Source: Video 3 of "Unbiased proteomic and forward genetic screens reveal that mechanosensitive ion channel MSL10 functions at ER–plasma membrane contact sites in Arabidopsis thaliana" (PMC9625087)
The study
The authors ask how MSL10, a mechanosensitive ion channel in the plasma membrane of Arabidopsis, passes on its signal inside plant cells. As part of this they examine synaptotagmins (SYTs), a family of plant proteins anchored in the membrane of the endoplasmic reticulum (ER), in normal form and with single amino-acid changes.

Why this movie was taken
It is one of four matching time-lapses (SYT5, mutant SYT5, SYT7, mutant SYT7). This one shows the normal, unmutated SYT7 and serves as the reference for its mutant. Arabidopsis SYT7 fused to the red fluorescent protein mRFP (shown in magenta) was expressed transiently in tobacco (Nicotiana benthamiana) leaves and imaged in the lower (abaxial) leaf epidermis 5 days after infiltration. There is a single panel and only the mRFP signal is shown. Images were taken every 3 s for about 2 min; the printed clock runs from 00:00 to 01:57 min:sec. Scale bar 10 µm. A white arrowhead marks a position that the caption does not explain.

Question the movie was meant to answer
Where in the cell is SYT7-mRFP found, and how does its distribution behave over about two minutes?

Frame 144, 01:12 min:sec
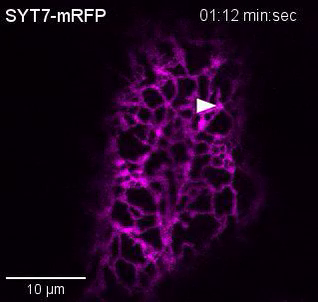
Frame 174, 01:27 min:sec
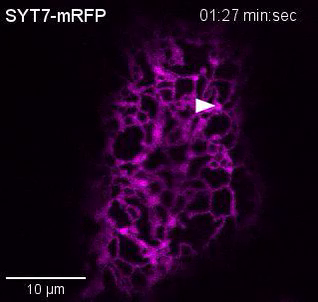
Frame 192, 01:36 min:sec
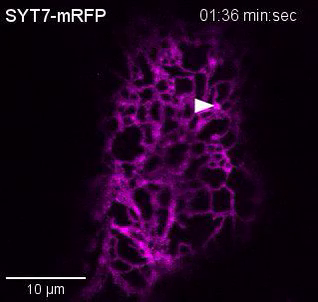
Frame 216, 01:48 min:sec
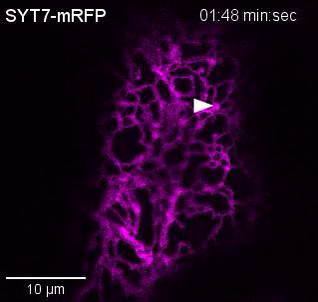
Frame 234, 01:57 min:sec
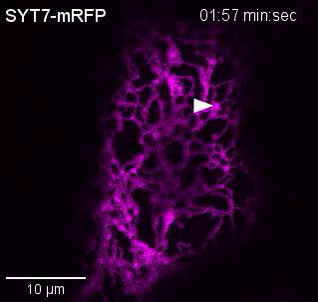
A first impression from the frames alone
A honeycomb of polygons about 1 µm across survives for about 50 s. Frames: slanted, uneven meshes settle from about 01:03 into a compact group of small polygons. The group is still recognisable at 01:57, although the large polygon beside it gains and loses a connection and the centre is rebuilt several times. Established knowledge: a small polygon in a tensed tubule network tends to close as its junctions slide together, so a cluster of tiny, durable ones needs something to hold it open. Inference: the vertices may be closely spaced ER–plasma-membrane contacts, the ER may be packed around small organelles, or this margin may lie outside the moving actin tracks. SYT7 is not visibly concentrated at every vertex, so tethering by SYT7 itself is not shown.

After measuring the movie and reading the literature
A lasting honeycomb of tiny ER loops
In one tobacco leaf cell, five neighbouring loops of the endoplasmic reticulum, each about one micrometre across, stayed open and kept their places for the last 42 seconds of the movie; what keeps them open was not tested.

What holds these loops open was not tested: the files contain no contact, membrane or organelle marker, no actin drug and no time-lapse of a plain ER marker. What can be said is that the loops are there.

Reduced to its 40 distinct images, the movie shows slanted, uneven meshes at 48-60 s that subdivide into a compact group. Five of five hand-seeded loops, in one group in one cell, were followed together from 01:15 to the end, 42 s. Their positions vary by an SD of 0.04-0.10 µm about the group centre, mean nearest-neighbour spacing stays at 0.95-1.04 µm, and none steadily shrinks. Among automatically found holes, shuffling the frames leaves no 45-s track. The reader's first refutation, that loops exchange and only texture persists, is therefore not met.

Several measurements limit this. Only 18 of 196 small holes in the movie last 45 s, and the automatic screen at u24 kept two of the five loops. The group flexes: one pair ranged from 1.56 to 2.14 µm. Its pattern correlation over 42 s is merely median. The group changes little between images (0.104), but the ring round it changes as much as the whole cell (0.174 and 0.178), so a quiet margin is not shown.

Durable holes of this size also occur in all three companion movies, 28/194 with SYT5, 48/248 with SYT5 S66F and 2/80 with SYT7 G427R. SYT5 S66F has a second honeycomb, up to eight adjacent minima for 18 s, with walls unchecked. Thus SYT7 itself is not needed, although every cell overexpresses some SYT. The second refutation, a plain ER marker, is untested: the paper's ER-CFP images are stills, in which both meshes coincide.

I lean to pinning of some junctions, about 40%, because static anchors and SYT1-dependent reticulation are published. Organelles occupying the loops are almost as likely, about 35%: size and spacing fit mitochondria or peroxisomes, which are known to lie among ER polygons, while the loops' origin by subdivision in place is mild evidence against. A perforated sheet is not excluded.

The paper mentions only dynamic tubules and persistent puncta. The nearest paper I opened maps tubules lasting about 23-80 s in tobacco with a plain ER marker, so persistence on this scale is ordinary. What is left as new is the description of one compact group of tiny loops, each kept for 42 s.

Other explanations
(1) Mitochondria, peroxisomes or Golgi occupying the loops, about 35%. For: round ~1 µm holes at 1.0 µm spacing here and 1.1 µm in SYT5 S66F; published sizes 0.2-1.5 µm and 0.4-1.5 µm. Against: loops arise by subdivision in place and hardly move for 42 s. Similar size is weak evidence because blur and the search scale favour ~1 µm. Test needed: an organelle marker; cannot be run. (2) A quiet margin outside the streaming tracks, about 10%. The ring round the group changes as much as the cell (0.174 v 0.178), which is against it; low change in the group itself is nearly a restatement of its stability. (3) A perforated ER sheet, about 10%: not excluded at this resolution. (4) Holding by SYT7 itself, about 2%: durable holes are also found with SYT5 and SYT5 S66F, though all these cells overexpress a SYT. (5) Chance texture with loops exchanging, about 3%: against it, checks.

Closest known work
Nearest, passages opened: PMC4033215, persistency maps in tobacco with GFP-HDEL in which highly persistent tubules last about 23-80 s, with mesh size measured. Same: persistence over tens of seconds without any SYT fusion. Different: individual ~1 µm loops are not followed in the passages read. Also opened: PMC6395764, polygonal regions, persistency and static anchors; PMC5100027, SYT1 spots on stationary tubules, SYT1 needed for the reticulated net; PMC4585081, mitochondria nestled in ER polygons and clustered in ER corrals; PMC3721060, peroxisomes moving with ER polygons; PMC7094074, classes of ER motion; PMC7337092, SYT1/SYT5/CLB1(SYT7) complex. PMC6181054 (immobile tubules with SYT contacts) could not be opened. LEFT AS NEW: only the description of one compact group of ~1 µm loops each kept for 42 s.

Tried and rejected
A loose blob tracker gave thousands of short tracks and false minima inside large polygons; replaced. Patch correlation as proof of special stability failed (median rank). A quiet margin failed: the surrounding ring is as active as the cell. A SYT7-specific hold is not needed. The low count in SYT7 G427R (2/80) was not pursued: one movie, 17-px drift and fading. Searches for a named cluster of small plant ER polygons found none, in open titles and abstracts only.

